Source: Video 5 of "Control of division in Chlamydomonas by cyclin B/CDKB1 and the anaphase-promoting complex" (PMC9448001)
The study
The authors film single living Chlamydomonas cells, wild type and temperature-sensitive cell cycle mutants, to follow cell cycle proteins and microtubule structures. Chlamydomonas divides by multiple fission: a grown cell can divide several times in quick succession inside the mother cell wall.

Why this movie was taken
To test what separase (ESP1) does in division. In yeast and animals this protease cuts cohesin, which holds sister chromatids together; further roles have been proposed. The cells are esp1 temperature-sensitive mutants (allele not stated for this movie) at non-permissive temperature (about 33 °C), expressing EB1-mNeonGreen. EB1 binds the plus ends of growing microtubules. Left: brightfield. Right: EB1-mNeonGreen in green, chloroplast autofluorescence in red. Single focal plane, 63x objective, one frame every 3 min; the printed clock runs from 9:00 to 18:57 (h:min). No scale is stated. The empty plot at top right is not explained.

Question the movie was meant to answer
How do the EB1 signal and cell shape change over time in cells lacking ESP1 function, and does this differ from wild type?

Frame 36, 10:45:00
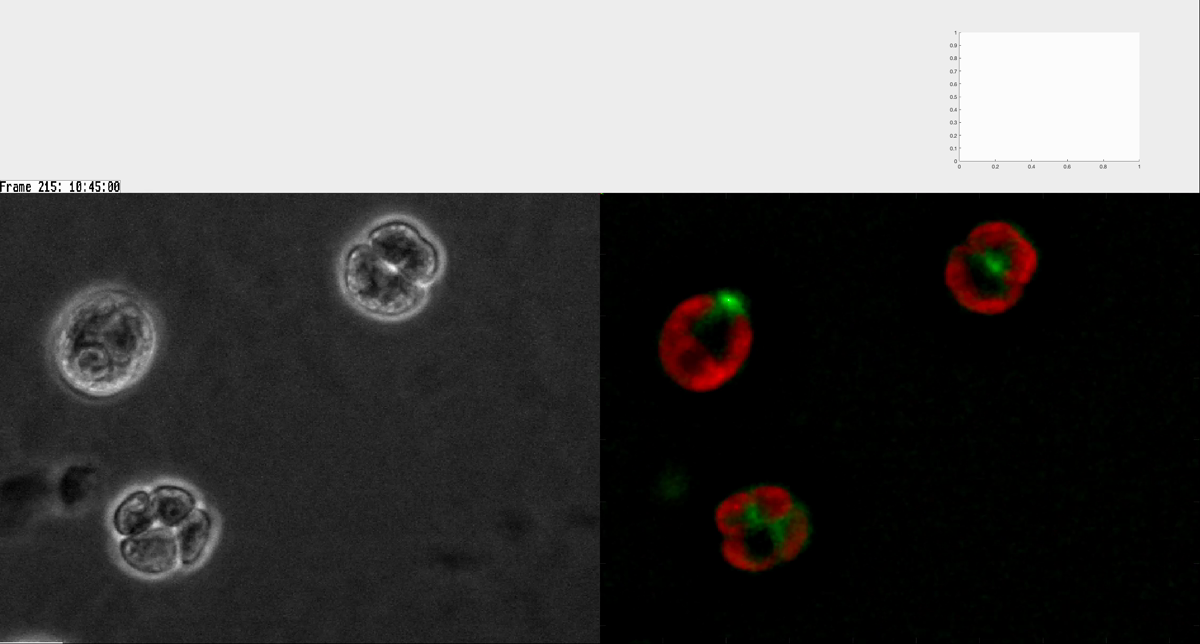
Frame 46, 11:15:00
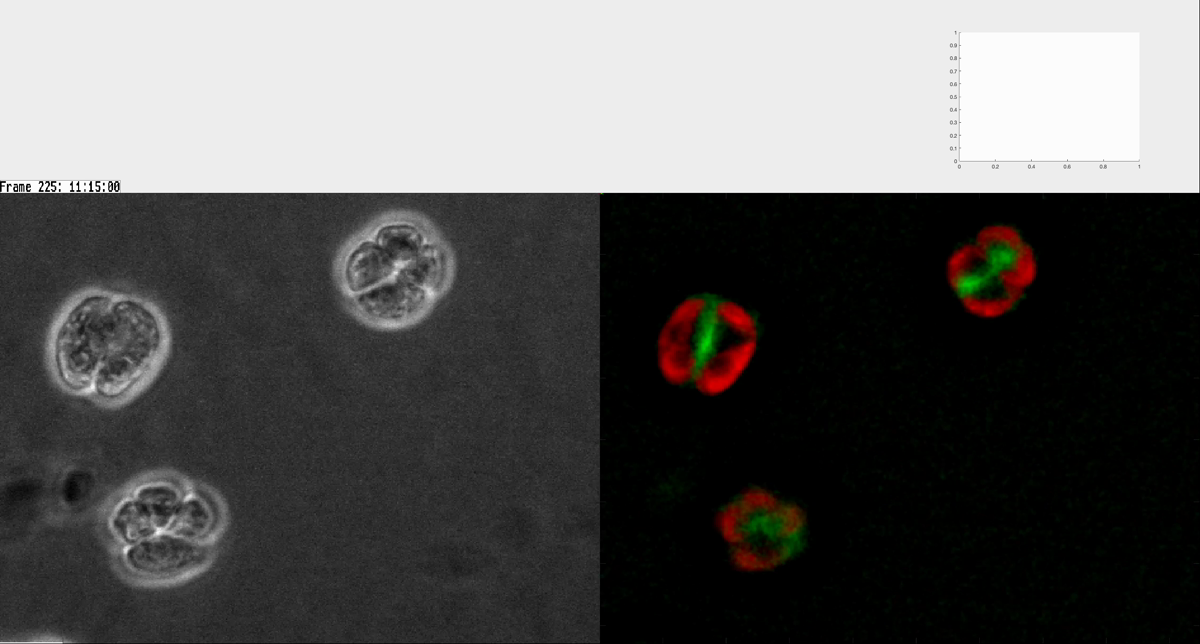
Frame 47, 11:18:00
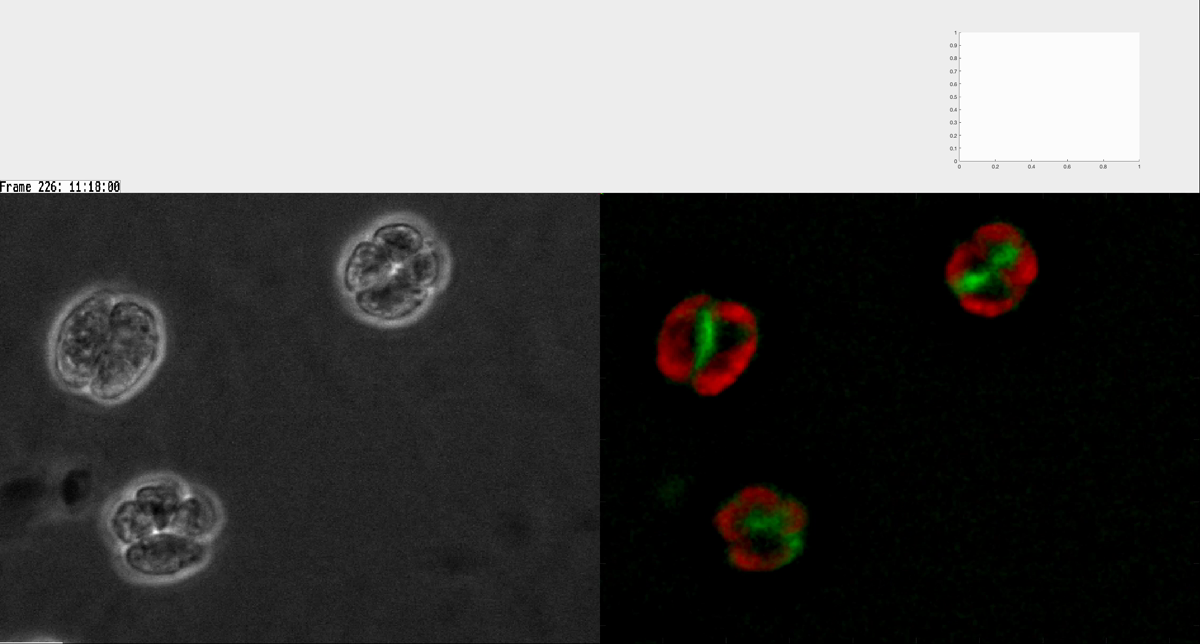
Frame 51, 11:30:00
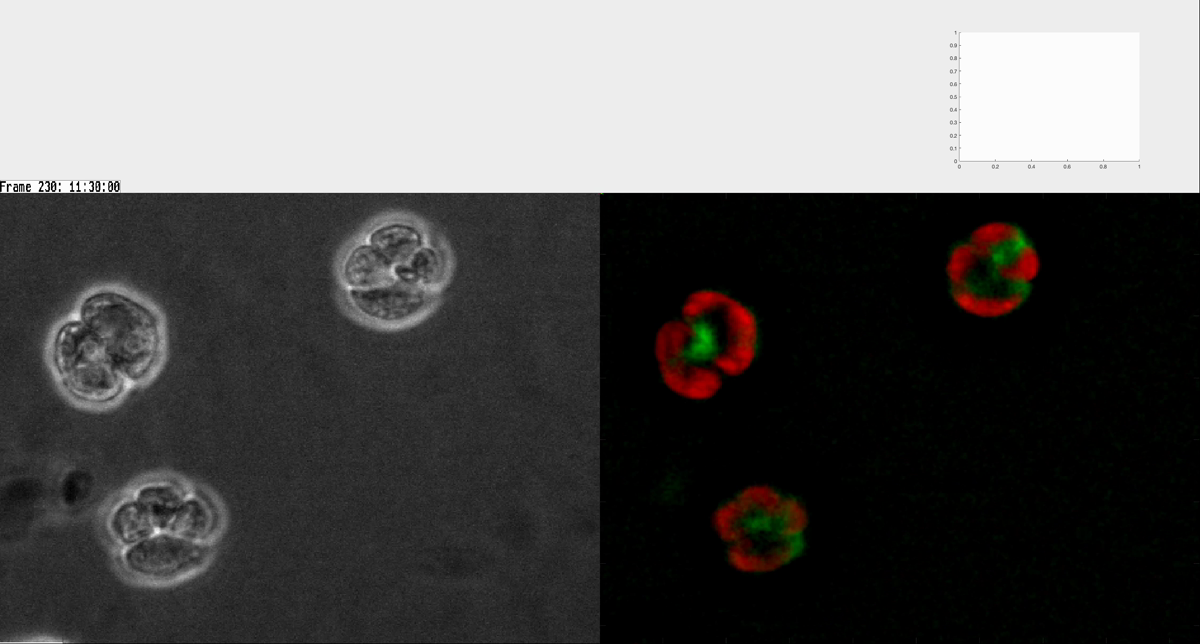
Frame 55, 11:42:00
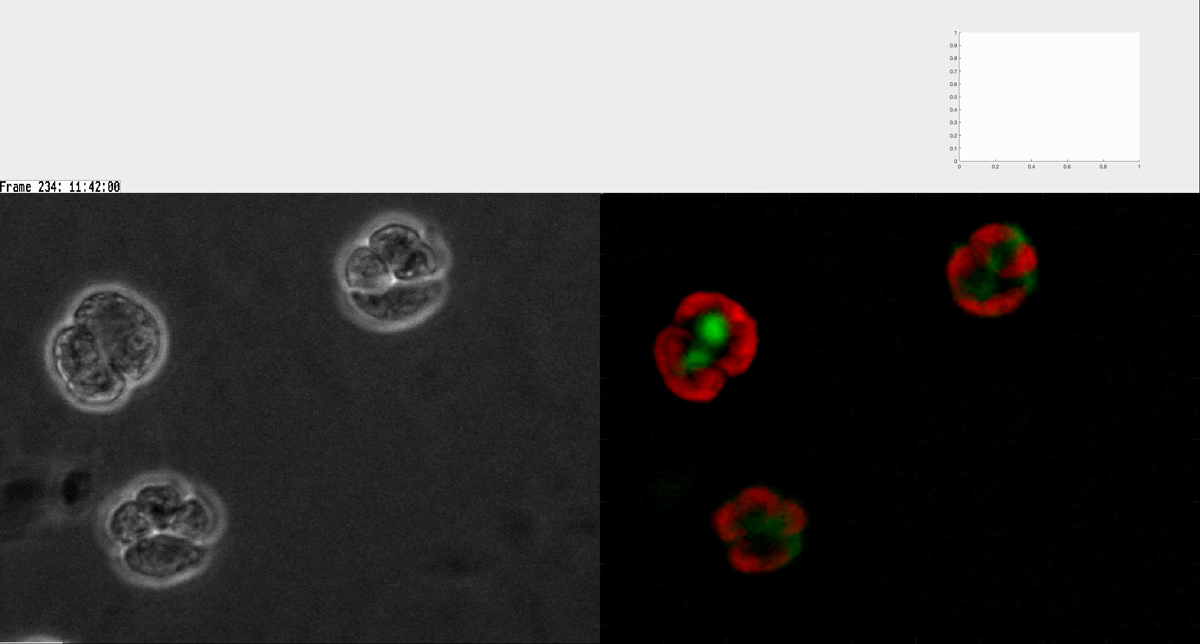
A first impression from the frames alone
A half with no visible spindle cleaves on time, in the left cell while its sister still holds its mass. Seen: at frame 56 the left cell's half without a clear mass already has a furrow-like EB1 streak reaching a chloroplast cleft, while the other half keeps its compact mass. Both halves are cleaved by about frame 60. The upper cell also shows EB1 along new boundaries in both halves after a mass mainly in one. Inference: furrow timing and placement may follow a cell-wide signal or basal-body-linked microtubules and may not need a local spindle or chromosomes. The two halves may also be exiting mitosis separately.

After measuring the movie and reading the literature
Half with less spindle signal still cleaves
In three of three green-alga cells lacking the enzyme that separates chromosomes, the half-cell with little spindle signal still cleaved in the second division, and in one of the three it clearly did so about 6-9 minutes before the half holding the main spindle-like mass; whether it truly had no nucleus or spindle could not be tested.

The decisive test cannot be run here: the movie has no DNA or basal-body label and a single plane, so absence of a spindle or nucleus is not shown in any cell.

In wild-type Chlamydomonas the second division shows two spindles together, one per half, and both halves cleave together. The one-cell control movie shows this (EB1 share 0.50, furrow lines in both halves), and the paper calls it almost invariable.

In the separase mutant the second division is lopsided in three of three cells. One half holds most EB1 in a compact mass (0.68-0.82 in the left cell, 0.65-0.84 in the upper, 0.90-0.92 in the lower), yet the other half also cleaves. In one of three it is clearly first. In the left cell the mass stands in frames 54-56 while the other half gains a streak on its future cleft and its chloroplast splits from 55; the mass-bearing half splits from 58, a lead of 6-9 min. In the upper cell the lead is 1-2 frames, but its early half gains a round spot that may be a small spindle. In the lower cell there is no lead.

The likely background is the paper's own finding: without separase one large nucleus stays in one body of a multi-lobed cell. Bodies without visible DNA must then arise by cleavage, so furrows that do not need separated sisters are already reported. What is left as new is the timing in each half, since the paper calls later cycles difficult to interpret.

Mechanism is untested. Rootlet microtubules are tied to furrow placement and could act where no nucleus lies. The nucleated half might be delayed by a checkpoint kept inside its nucleus, as in budding yeast. The mass lasts 2 frames in round one and 3 or 3-4 in round two in two cells, but 2 and 2 in the third; about 6 in round three of one cell. That hints at delay without establishing it.

Several measurements count against the reading: the dim lobe at frame 54, round spots in two early or equal halves, 0.31-0.36 of EB1 already in the left cell's early half at 52-53, and a body that stays undivided in round three. A brief or out-of-focus spindle remains the main rival. With cdc20 or cdc27 lost, the spindle persists and no furrow was seen, so APC activity may set the timing.

DNA, basal-body and EB1 labels filmed in z-stacks every 30-60 s would decide it.

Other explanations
1. Hidden spindle (about 0.3). A wild-type spindle lasts ~3-4 min and the paper states not all are in focus, so one could fall between frames or out of plane. For: lobe at 54, round spots in the upper and lower cells. Against: single nucleus in Fig 4A; asymmetry in 3 of 3 cells while the one wild-type pair is equal.
2. Unequal DNA (about 0.15, overlaps 1). Both halves hold some chromatin and leave mitosis separately. For: small extra DNA spots in some esp1 cells. Against: paper reports almost all DNA in one nucleus.
3. Carry-over from earlier microtubules (about 0.15). For: 0.31-0.36 of EB1 in that half at 52-53, before the mass. Against: signal brightens at 55-56 and a new chloroplast cleft appears then.
4. Focus or display scaling (under 0.1). Focus varies, but in the left cell the cleft appears in brightfield, chloroplast and EB1 and persists.
5. Cell-wide signal versus independent local exits, undecided: lower cell simultaneous, left cell staggered, upper cell suggestive.

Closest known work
Nearest, PMC9448001 (opened): same mutant; one nucleus in one body with continued cytokinesis is reported. Left as new: per-half EB1 and cleft timing in round two, with one clear lead in 3 cells.
PMC1913206 (opened, passages): fission yeast compartments without nuclei or spindle pole bodies assemble actomyosin rings, inefficiently. Same kind; differs in organism, actin machinery and forced septation signal.
PMC6602339 (opened, passages): in closed-mitosis yeast, checkpoint effectors stay in each nucleus and two spindles in one cytoplasm enter anaphase at different times in 59.6% of zygotes. Resembles a nucleus-local delay; differs in having two nuclei and anaphase as readout.
PMC3540033 (opened, passages): Chlamydomonas basal-body mutants misplace furrows; placement depends on centrin and rootlet microtubules. No anucleate cleavage in the passages read.
PMC9016623, PMC7349700 (abstracts only): Dictyostelium multinucleate cells furrow at spaces free of asters; nuclei present.
Tulin & Cross 2014, cited for esp1, was not found by search and not read.

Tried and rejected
First crop of the left cell cut off its top, redone in a check. 'Every mass-poor half cleaves early' rejected: no lead in the lower cell. 'One cell-wide signal cleaves every body' weakened by the undivided body in round 3. A steadily lengthening mass is not general: 2 and 2 frames in the lower cell, and round 3 scored in one cell. The rim kymograph did not resolve the upper cell's upper cleft, nor clearly the lower cell's; brightfield was used. Pure carry-over of EB1 was first rejected but is kept as a minor rival, since signal precedes the mass.

